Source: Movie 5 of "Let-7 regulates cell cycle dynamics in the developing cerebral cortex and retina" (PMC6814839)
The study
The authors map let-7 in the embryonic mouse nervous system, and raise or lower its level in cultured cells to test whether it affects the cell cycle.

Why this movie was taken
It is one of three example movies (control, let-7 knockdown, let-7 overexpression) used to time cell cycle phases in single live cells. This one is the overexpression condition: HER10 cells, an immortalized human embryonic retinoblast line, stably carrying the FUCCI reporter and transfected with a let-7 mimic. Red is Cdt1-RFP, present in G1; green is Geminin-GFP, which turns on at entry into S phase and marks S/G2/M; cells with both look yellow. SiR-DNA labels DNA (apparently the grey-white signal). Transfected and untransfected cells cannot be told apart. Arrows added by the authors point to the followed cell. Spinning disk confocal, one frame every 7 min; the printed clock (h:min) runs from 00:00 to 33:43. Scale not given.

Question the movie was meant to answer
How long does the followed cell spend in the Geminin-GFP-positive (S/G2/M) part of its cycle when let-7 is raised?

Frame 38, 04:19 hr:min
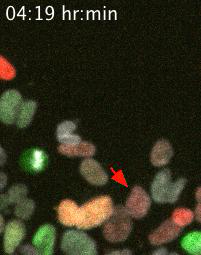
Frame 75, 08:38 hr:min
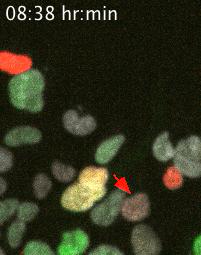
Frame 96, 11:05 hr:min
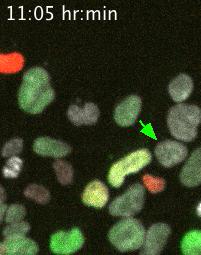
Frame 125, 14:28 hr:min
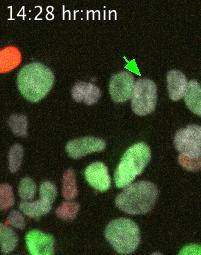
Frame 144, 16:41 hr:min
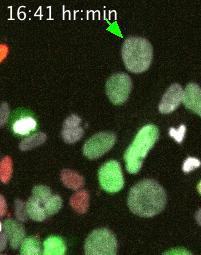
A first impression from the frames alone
Geminin-positive time varies about two-fold within this one dish, perhaps in two groups. Seen, by linking nuclei across sampled frames: the cell touching the followed one crosses G1/S at about the same time (Geminin-positive by about 07:40-08:38) but divides at 21:35, roughly 13-14 h later. The large initially bilobed cell is mainly Geminin-positive from about 03:00-05:00 and divides at about 17:51, also roughly 13-15 h. Another neighbour, positive by 05:43, divides at 28:07 (about 22 h), and the followed cell takes about 23 h. A second mid-field nucleus, positive by about 07:40, is still undivided at 33:43 (at least 26 h). Inference: a short and a long group would be expected if only some cells took up mimic, so untransfected cells may already be in this field as controls. Lineage history, reporter load or DNA damage could give the same spread, and five cells cannot prove two groups.

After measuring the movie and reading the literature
Neighbouring cells take unequal times to divide
Five neighbouring cells followed in one let-7-treated dish differ at least 1.8-fold in the time from starting DNA copying to dividing, but untreated cells vary about as much in the paper's own plot, and two separate groups are not shown.

What could not be tested comes first: nothing in these films marks which cells took up the let-7 mimic, so whether slow cells are the transfected ones is unanswerable here.

The spread itself is seen. I followed five nuclei by checked crops and timed Geminin onset from the green/red ratio, close to the authors' arrow change. Three have complete phases: the followed cell 22.9 h (paper 23.3 h), its touching neighbour 15.8 h, a mid-field neighbour 24.0 h. A fourth was undivided after 28 h. The range is therefore at least 1.8-fold, while moving the onset threshold changes a value by only 1-1.6 h.

The stated short group fails. The touching cell entered S about three hours before the followed cell, not together with it. The bilobed cell was already Geminin-positive when filming began, so its phase is at least 17.8 h, not 13-15 h; only a later colour criterion brings it to about 16.5 h. With two of five values being lower limits, no grouping can be drawn from this field.

The paper already plots the variation. In Fig. 9E, 38 mimic cells run from about 13.7 to 30.4 h and 29 control cells from 12.6 to 26.6 h. The two sets have equal relative width and the same shape once their means are aligned, and neither departs from a single mode by the Silverman test; one linear-scale mixture fit did prefer three components, apparently because of paired extreme points. The fastest tenth is also later in the mimic set, by 2.9 h, with a wide interval of 0.15-4.6 h. Simulation shows what this can exclude: half or more untransfected cells fits poorly, whereas 20-30% fits about as well as none. The authors themselves say transfected and untransfected cells cannot be told apart.

The most economical account is ordinary variation in S and G2, known from unperturbed human lines (PMC6423720). The DNA dye may add to it: these films used 1 uM SiR-DNA with verapamil, a dose reported to delay S/G2 by a modelled 26-33 h in other lines (PMC5962532). That report found mitosis of normal length, unlike the two-hour mitoses here, and control dishes carried the dye too; its effect in HER10 cells is inference.

The other films do not decide: the knockdown field holds one cell at least 1.4 times slower than its followed cell, and the control film is too short. A tagged mimic or let-7 sensor, and a dye-free film, would. The finding restates published scatter; its two-group reading is unsupported, though a small untransfected minority is not excluded.

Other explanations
1. Dye- and light-induced G2 delay varying by cell (as a contributor, about 50%; not exclusive with the best explanation). The paper used 1 uM SiR-DNA with 10 uM verapamil. 1 uM SiR-Hoechst (with 10 uM verapamil in U2OS) cut mitotic entry by more than 40%, with modelled S/G2 delays of 26 h (RPE1) and 33 h (U2OS) (PMC5962532). For: slow mitoses, 3 of 3 timed: A frames 254-276 (about 2.6 h), B 170-186 (about 1.9 h), C about 135-154 (about 2.2 h). Against: that paper found mitosis duration unchanged; measured delays there exceed the whole control S/G2/M here, so HER10 must respond less; the control dish carried dye too, so dye alone does not explain the mimic-control shift. Untested in HER10.
2. Mixture of transfected and untransfected cells as main cause of the spread (about 15-20%). For: authors say the two cannot be told apart; 20-30% untransfected fits the plot. Against: control is equally dispersed; half or more untransfected is disfavoured. No cell can be assigned.
3. Reporter load or onset threshold: changing the threshold moves durations by 1-1.6 h, too little for the spread.
4. Lineage, ploidy or abnormal nuclei: lobed nuclei and a Y-shaped metaphase are seen, but mothers are off film; untestable.
5. Tracking swaps: crop series show continuity for A, B, D, E; C before frame 26 was located only in sampled frames.

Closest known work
Nearest, opened: PMC6814839 (source): same cells, same quantity, same roughly two-fold range plotted; no test for groups. Left as new: only that the spread is visible inside one field.
PMC6423720 (opened, passages): phase durations in RPE, U2OS and H9 follow skewed Erlang-type distributions with G2 highly variable; differs in lines and PCNA reporter, no microRNA.
PMC5962532 (opened, passages): SiR-DNA at this paper's dose delays S/G2; differs in lines, no microRNA.
PMC10509460 (abstract only): dose- and light-dependent SiR-DNA damage.
PMC13280413 (abstract only): variable nanoparticle transfection between HeLa cells; no cycle timing.

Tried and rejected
Automatic segmentation and linking merged touching nuclei and jumped; replaced by checked waypoints. First frame-1 waypoints for cell C sat on a red neighbour; re-measured in a check. A check returned no output and was rerun as checks. Fixed G/R thresholds fail in very red cells (the bright orange pair, the Movie 3 followed cell), so those were not timed. My earlier argument that a raised fast end rules against any large untransfected subset was too strong; simulation limits it to about half or more. Search on let-7 and live S/G2 timing found only the source paper as relevant.

